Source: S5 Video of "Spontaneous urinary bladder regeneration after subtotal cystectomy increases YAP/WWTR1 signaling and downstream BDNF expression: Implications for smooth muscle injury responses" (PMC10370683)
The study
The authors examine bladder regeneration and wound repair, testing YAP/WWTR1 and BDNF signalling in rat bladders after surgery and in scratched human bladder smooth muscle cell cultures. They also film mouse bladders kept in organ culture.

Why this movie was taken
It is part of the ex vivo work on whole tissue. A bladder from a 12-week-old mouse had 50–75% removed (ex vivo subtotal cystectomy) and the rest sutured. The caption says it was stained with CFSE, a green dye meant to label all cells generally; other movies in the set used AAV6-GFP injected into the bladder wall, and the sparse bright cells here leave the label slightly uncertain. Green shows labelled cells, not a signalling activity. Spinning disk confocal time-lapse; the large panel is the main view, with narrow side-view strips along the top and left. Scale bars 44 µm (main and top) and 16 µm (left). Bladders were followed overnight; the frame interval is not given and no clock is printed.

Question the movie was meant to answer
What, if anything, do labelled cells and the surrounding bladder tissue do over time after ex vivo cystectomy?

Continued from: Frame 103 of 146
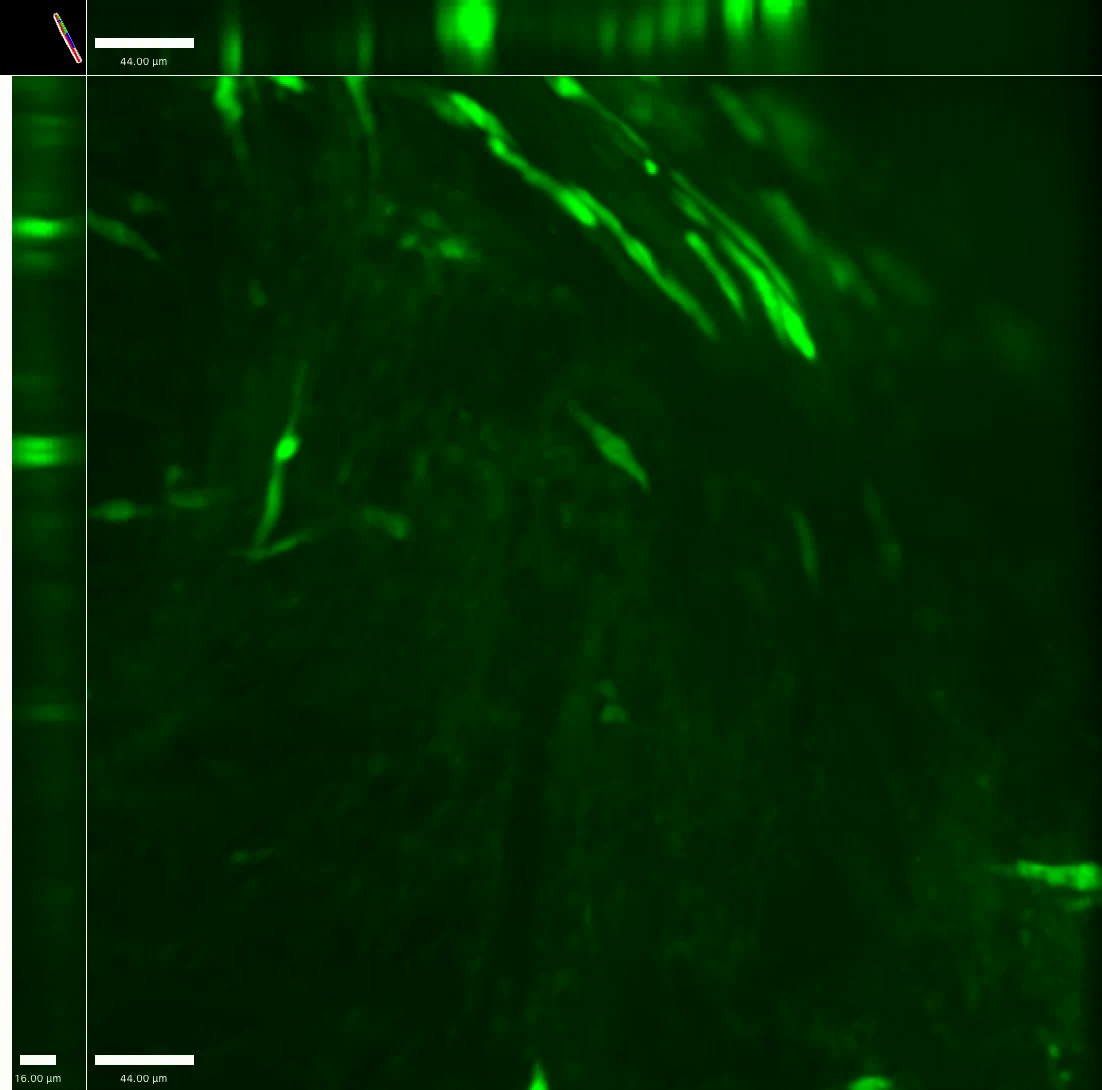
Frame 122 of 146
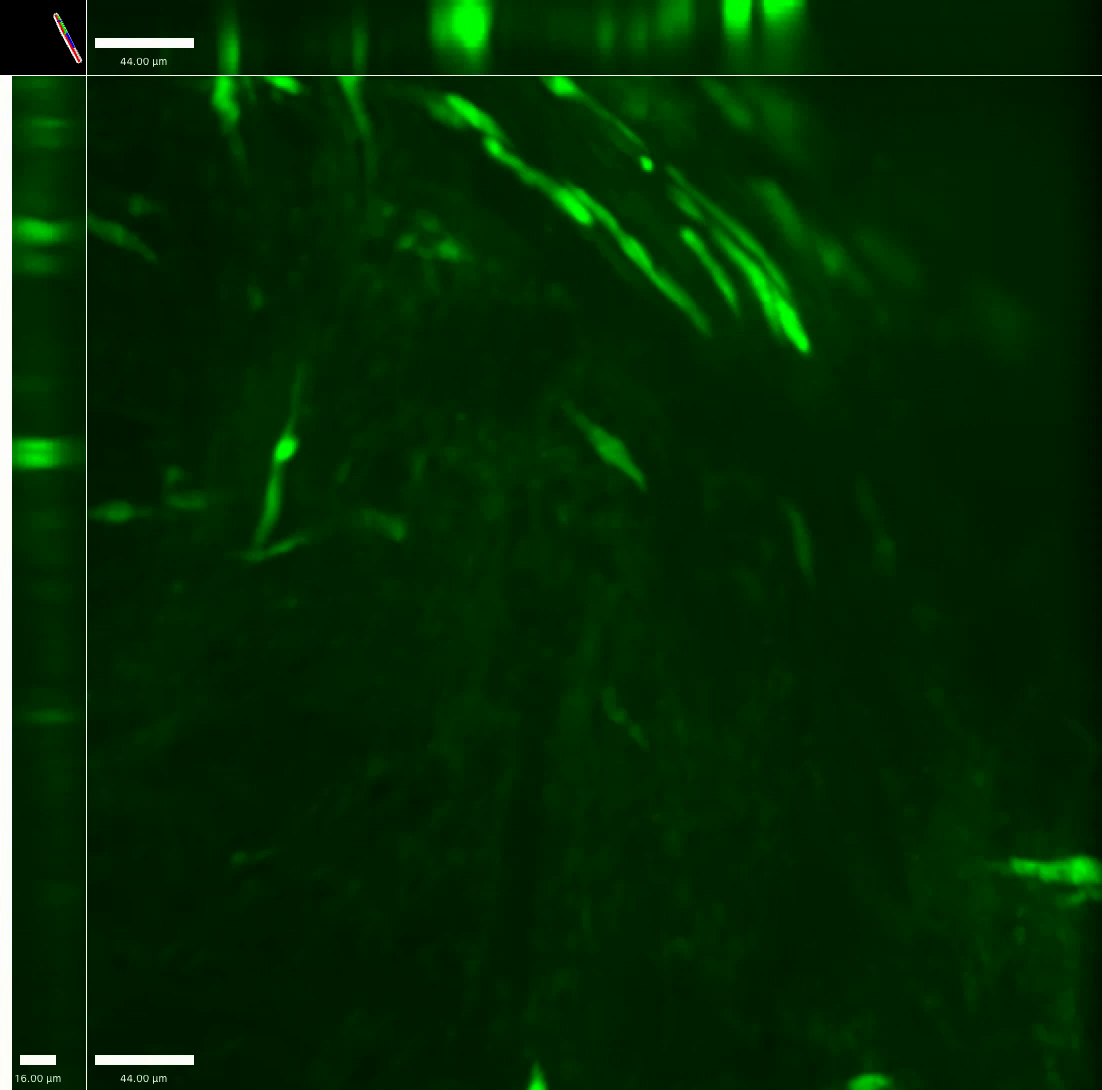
The outer part of the remnant wall still creeps, and it now also twitches. The outer strands and the far marginal cell move about 4 µm, the beaded strand and central spindle cell only 1.5–2.5 µm, and the rounded-body cell and its neighbours about 1 µm, drifting partly back, so the resistant region is no longer fixed. From about frame 108 the strands jitter from frame to frame. In the largest event, at frame 113, they jump about 1.5–3 µm farther and return in the next frame, while the rounded-body cell hardly moves. Stage vibration would shift everything, so this is brief tissue deformation, perhaps spontaneous detrusor contraction; isolated bladders show such phasic wall micromotions (PMC6335571). Persistent creep weakens simple relaxation.

The small pair of labelled bodies opens into a thin oblique chain in one frame, at frame 104, without a matching jump in depth, then stays similar. A small cell extending or breaking up is more likely than a new structure entering focus. Two small beads near the edge below the far marginal cell vanish, each in one frame, at frames 113 and 118, while the tissue around them stays, so more label is probably being lost suddenly. The larger spindle cells keep their shapes, and none visibly crawls or divides.

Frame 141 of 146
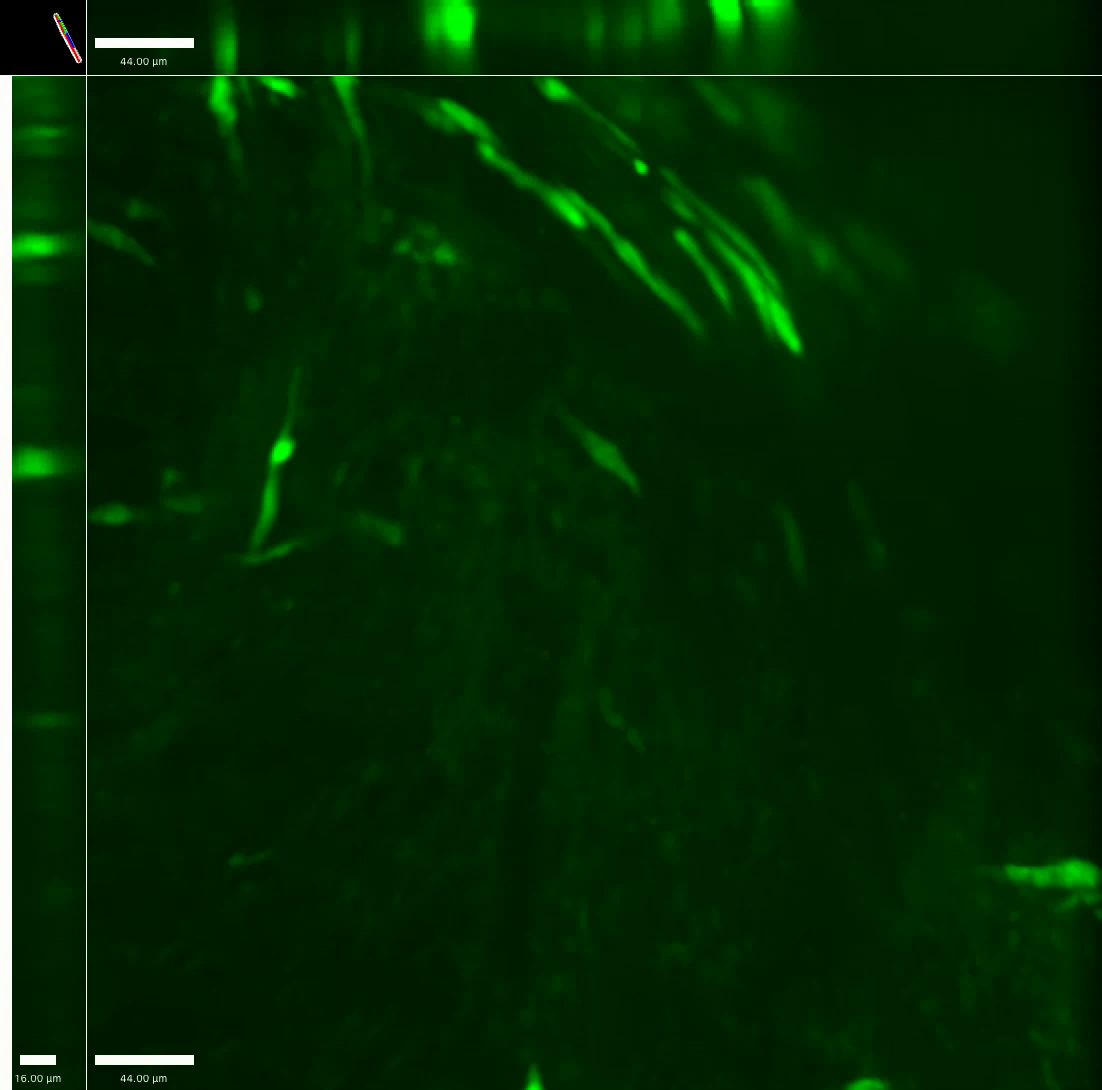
The remnant wall is now moving as a whole, with a smaller shear added on top. The rounded-body cell shifts about 1.5 µm, and its neighbours and cells low in the wall 1–2.5 µm. The central spindle cell moves about 3 µm, the far marginal cell 4 µm, and the strands 3–3.5 µm, nearly all in a similar direction. The resistant region is therefore yielding; a suture or dish contact may be giving way, though stage drift could also produce the shared part.

The wall moves slowly at first and faster through the second half of the interval. The central cell, the strands and the far marginal cell also still jitter by about half a micrometre to a micrometre between frames, more than the rounded-body cell does. Uneven speed and jitter weaken smooth relaxation, and fit frictional slip or small contractions of the muscle.

The central spindle cell, the beaded strand and two slender cells toward the margin gradually dim, while the rounded-body cell and its neighbours keep their brightness. The central cell's side view also moves about 1 µm back from the imaged plane, so the tilt is reversing and carrying this part of the wall out of focus. The thin oblique chain keeps its shape and rides along, giving no further sign of an independently moving cell. No labelled cell visibly crawls or divides.

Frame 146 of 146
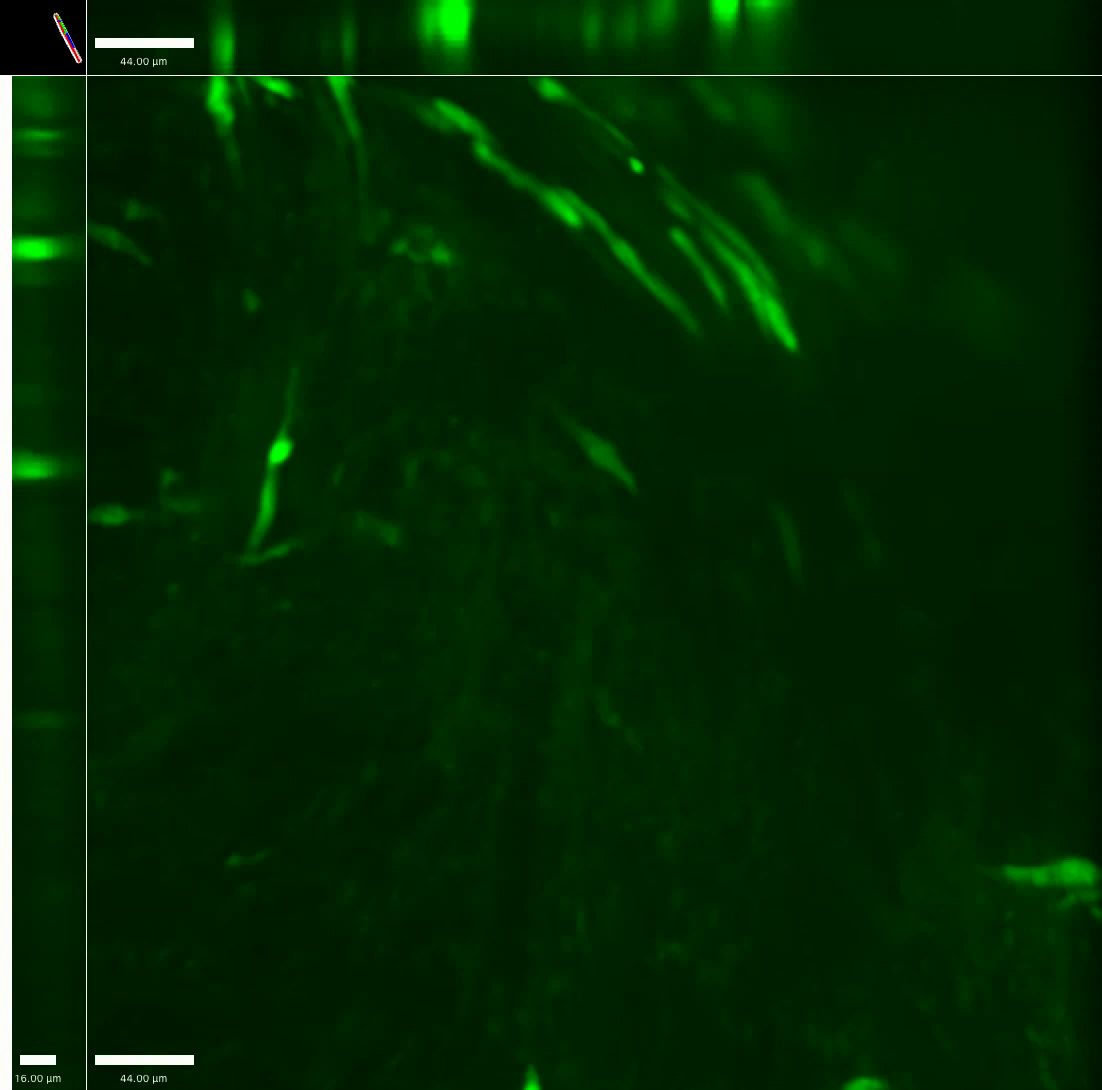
The remnant wall ends the movie still moving, slightly faster than before, with its labelled cells carried in much the same direction as over the last frames. The strands move about 2–2.5 µm, the central spindle cell about 1.5 µm, and the rounded-body and far marginal cells about 1 µm, so a small shear persists on top of the shared motion. In the last two frames most tracked cells flick back and forth by about half a micrometre. This could be another small contraction, but because it is widespread, vibration is not excluded.

The central spindle cell, the strands, the thin oblique chain and the slender cells nearer the margin all grow fainter together, while the rounded-body cell and its neighbours stay bright. The central cell's side view also shifts away from the imaged plane. This gradual regional dimming fits continued tilt, unlike the one-frame losses earlier in the movie.

Across the movie the larger surviving cells are transported and keep their shapes, with no clear crawling or division, while several other labelled cells or fragments went dark abruptly and probably died. Swelling, suture load or muscle tone could explain the movement. Repair is not ruled out, since most cells are unlabelled, no wound edge is identifiable, and without uncut tissue for comparison neither motion nor loss can be tied to the cystectomy.

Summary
The bladder remnant is a mechanically coupled tissue, with muscle bundles, fibroblasts and matrix sharing load, and culture tests what it does without blood flow or filling. Over 146 frames (overnight; no clock), the wall deforms and carries its surviving labelled cells, while others abruptly go dark. In the fibrous region and near the far margin, several cells or fragments lose their label within one or a few frames, by frames 6, 15, 19 and 33 and again at 45, 52, 113 and 118, probably by membrane rupture. From about frame 20 to 84 an outer block shears past a resistant region, fastest around frames 39–65, then slows. The strands and far marginal cell end about 23–35 µm from where they began and the central spindle cell about 17 µm, while the rounded-body cell strays by about 4 µm and returns to within 1 µm. From about frame 108 the outer wall also twitches, and late in the movie the whole field drifts and part of it tilts back out of focus. Relaxation, a yielding suture, swelling, muscle tone and some stage drift remain possible causes of the slow motion.

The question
The movie answers it partly. The tissue moves: frames 1, 39 and 84 show the strands and far cell sliding while the rounded-body cell stays nearly still, which uniform stage drift cannot produce. The larger surviving cells keep their spindle shapes through frame 146, and I saw no clear crawling or division, so most movement is passive transport within deforming tissue. Some labelled cells probably die, most of them early; without a death marker this is an inference from how suddenly the label disappears. The movie does not show whether cystectomy caused either, whether a wound closes or whether the bladder regenerates. No wound edge is identifiable, most cells are not brightly labelled, label and cell types are uncertain, and there is no uncut control.

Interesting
1. Labelled cells go dark in steps while adjacent cells stay bright, and some leave a faint outline in place (frames 13–15, 19 and 33). I am fairly sure the loss is not focus drift, less sure that it is death. Surgery, lost blood supply and light exposure are candidate causes. A membrane-impermeant DNA dye, in cut and uncut bladders and at lower light, would test this.

2. Shear concentrates between the resistant region and the outer block; the gap between the two spindle cells narrows about 4% by frame 146, while the gap from the central cell to the beaded strand widens about 7%. Late in the movie the outer strands make one-frame excursions, the largest 1.5–3 µm at frame 113, that the rounded-body cell does not share. Spontaneous detrusor contractions, known in isolated bladders (PMC6335571), could explain these. Faster imaging with and without a calcium-channel blocker would separate muscle activity from passive yielding.

3. A small labelled pair rides with the tissue until about frame 77, then changes shape and opens into a thin chain in one frame, at 104, with little change in depth. The cluster between the rounded-body cell and the beaded strand also shortens, from a long tapering body at frame 39 to a clump by frame 134. Reshaping, fragmentation and tilt are all possible; confidence is moderate for the pair and low for the cluster. Deeper, faster stacks with a membrane label and an immune-cell reporter would distinguish them.

